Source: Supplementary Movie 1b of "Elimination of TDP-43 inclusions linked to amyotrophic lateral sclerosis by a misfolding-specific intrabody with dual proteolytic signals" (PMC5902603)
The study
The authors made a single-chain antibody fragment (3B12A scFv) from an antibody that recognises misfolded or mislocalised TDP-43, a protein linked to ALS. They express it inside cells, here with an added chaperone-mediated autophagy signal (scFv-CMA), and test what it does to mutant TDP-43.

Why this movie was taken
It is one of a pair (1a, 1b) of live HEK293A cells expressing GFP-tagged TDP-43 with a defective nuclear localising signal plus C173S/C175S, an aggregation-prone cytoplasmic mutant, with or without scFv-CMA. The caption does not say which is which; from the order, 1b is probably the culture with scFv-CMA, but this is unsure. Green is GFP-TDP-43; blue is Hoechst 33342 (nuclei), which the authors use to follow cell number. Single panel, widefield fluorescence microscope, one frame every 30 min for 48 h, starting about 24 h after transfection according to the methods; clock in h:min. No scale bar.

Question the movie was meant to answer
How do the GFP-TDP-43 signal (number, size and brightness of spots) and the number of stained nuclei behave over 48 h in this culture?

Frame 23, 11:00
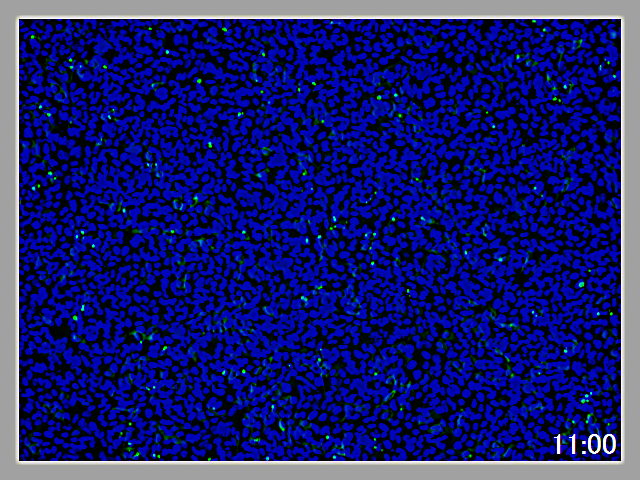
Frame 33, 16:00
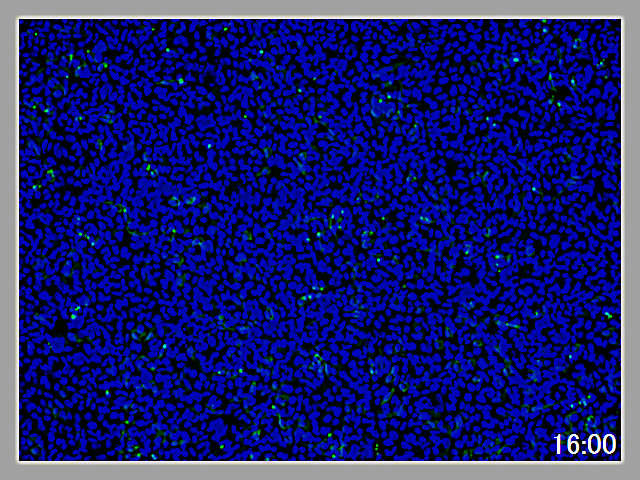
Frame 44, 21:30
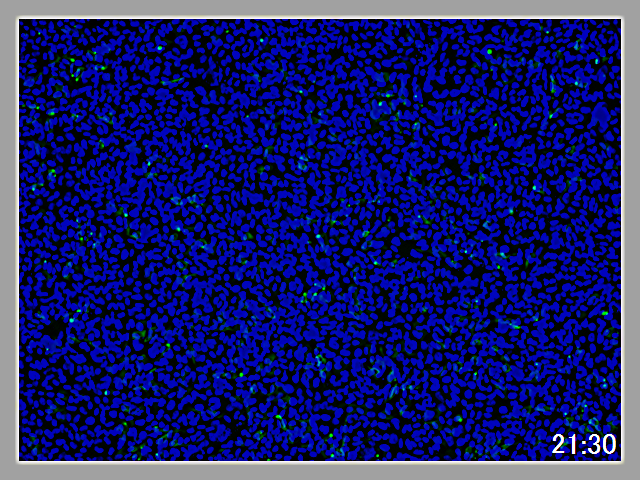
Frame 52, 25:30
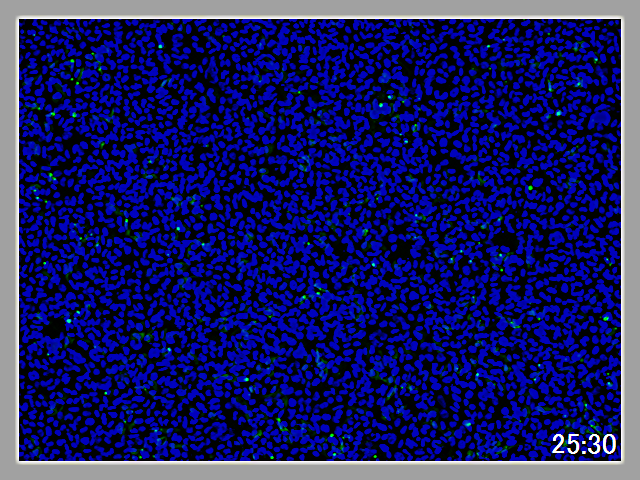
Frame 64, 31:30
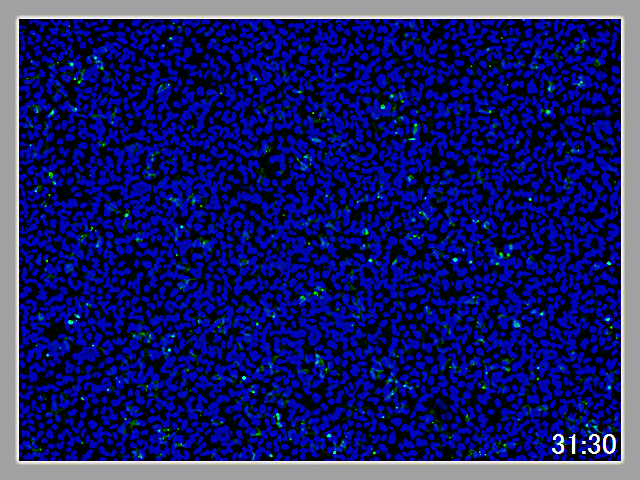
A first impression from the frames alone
A long-lived TDP-43 body appears to stay fixed in place for about 22 h after its host rounded up, and may have outlived the host. Seen: a compact GFP-TDP-43 spot is already at this site by 9:30 and carries a faint tail in the middle of the movie. It is a bright rounded body at 24:30, shifts by one to two nuclear widths by 26:00, then shrinks. The notes stop there, suggesting death, clearance or a focus change. In later sheets a small bright spot stays at almost the same place from about 26:00 to 48:00, while neighbouring nuclei rearrange and a gap opens beside it. Inference: after rounding, the host may have died or detached and left a resistant TDP-43 remnant stuck to the substrate or to a neighbour. A stationary host with one stable inclusion is the main alternative. If it is a remnant, spot counts include aggregates that no longer belong to living cells and that autophagy in the original host cannot reach. It would also be material a neighbour could take up.

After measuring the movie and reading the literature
Protein clump outlives the cell that made it
In one cell of this movie a bright clump of the ALS protein TDP-43 appears to outlive its host: the cell breaks into fragments at about 24 hours, and the clump shrinks by about half and then stays equally bright for the last 19 hours, a kind of survival already published in 2017.

What cannot be tested comes first. The movie has no viability dye, membrane marker or z-stack, and the nuclear layer is saturated, so host death, loss of the host nucleus, and whether the body lies on the dish, on cells or inside one are inferences. The claim concerns one object. Of 12 automatically found candidates in the same movie, this is the only clear one; movie 1a is too crowded to test.

In that one case the sequence is good. A HEK293A cell with diffuse mutant GFP-TDP-43 forms a compact inclusion at about 9:00 and carries it, with a tapering cytoplasm, for some 14 hours. Between 23:00 and 24:30 the cytoplasm draws in, balls up and breaks into a dim ball and debris while the inclusion stays bright. GFP around the spot falls more than twentyfold in two hours. The body hops two nuclear widths in one half-hour interval, matched by brightness, with the only nearby competitor accounted for. It loses half its signal between 27:30 and 29:00, then holds it for 19 hours (1549 +/- 90). Survival past the host is the best reading, at about 80%.

Several measurements went against the first reader. The body is not unusually fixed: 76% of nuclei that could be followed for 19 hours are as still or stiller, as are 40% of inclusions in labelled cytoplasm. Its apparent motion with neighbouring nuclei (r=0.51) is withdrawn as evidence, because inclusions in labelled cytoplasm give a median of only 0.13 and other bare spots scatter around zero. Cells without an obvious inclusion also leave bright bodies for nine hours or more, so lasting GFP is not proof of a resistant aggregate; that the compact body preceded break-up is what favours one. Uptake by a neighbour is untested.

The source paper does not mention remnants in the passages, Fig. 5 or supplement text read. Its counts take all GFP areas above a threshold and over 10 square micrometres, so this spot would probably be counted. That is a caution about one spot, not a measured bias.

The biology is published: a 2017 time-lapse study showed TDP-43 aggregates staying visible for over 30 hours after host collapse, some entering neighbours (PMC5466347). What remains is one further example in a different cell and construct.

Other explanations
1) Living stationary host with a stable inclusion: fragmentation of the tail and loss of cytoplasmic GFP speak against it. About 8%.
2) The late spot is a different body: the second corpse is accounted for at frames 52-54 and brightness matches, but the hop is unbridged. About 8%.
3) The remnant is a condensed whole corpse rather than a bare inclusion: a neighbour that broke up at frame 39 with no inclusion also became a bright body visible to at least frame 58, and the cell at (466,420) rounded into a bright body with no obvious prior inclusion, visible for about 12 h. So persistence of GFP alone does not prove an aggregate. Here the compact spot came first and halved afterwards, which favours the inclusion. About 25% within the death reading.
4) Taken up by a neighbour: untested, as neighbours' cytoplasm is unlabelled. About 20-25% within the death reading.
5) Drift, repeated frames or bleaching: drift at most 1.5 px, no repeated frames, late GFP flat. Rejected.

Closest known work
PMC5466347 (opened at passages), PLoS One 2017, is the nearest: time-lapse of DsRed- and EGFP-TDP-43 aggregates in rat neural-stem-cell-derived neurons and glia with proteasome inhibition; cells swell and collapse, aggregates stay visible as insoluble material for over 30 h, and some are taken up by neighbours. Same: inclusion grows, host is lost, fluorescent body persists about a day. Different: HEK293A cells, mNLS C173S/C175S mutant, scFv-CMA probably present, no proteasome inhibitor in this assay, blebbing rather than swelling. What is left as new is only one example in that setting.
PMC4628302 (opened at passages): purified TDP-43 aggregates are taken up by NSC-34 cells with membrane ruffling; bears on uptake only.
PMC7301158 and PMC6565888 (seen in search only): cell-to-cell transfer of TDP-43.

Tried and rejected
1) Coupling to neighbouring nuclei, withdrawn: this spot gives r=0.51 (1 of 80 distant sites as high), but the positive control fails, since 67 cytoplasm-bound spots give a median of only 0.13, and 11 bare tracks range from -0.42 to 0.46, median 0.12. The measure cannot say what the body is attached to.
2) Immobility as a mark of remnants: bare and cytoplasm-bound spots in 1b move alike over 9 h (3.8 vs 4.4 px).
3) Automatic cytoplasm-to-bare search: the strict version missed this known case because of the 13-px hop; with 15-px linking it was found but timed wrongly, at frame 39 instead of 48-50. Of its 12 candidates I read 1 as clear, (82,119) as a possible collapse, (466,420) as a rounded cell without an obvious inclusion, and the rest as merging neighbours, track swaps or unclear. It is not a rate.
4) Signal halving: not general. Among the 12 candidates late GFP is below, equal to or above earlier GFP.
5) Bare-spot share in 1a (1-3%) vs 1b (about 10%): not a treatment effect, because crowding in 1a fills the ring.
6) First backward tracker jumped to the second corpse, replaced. Image-correlation flow underestimated motion; nucleus matching had undefined centroids in checks and was repeated.

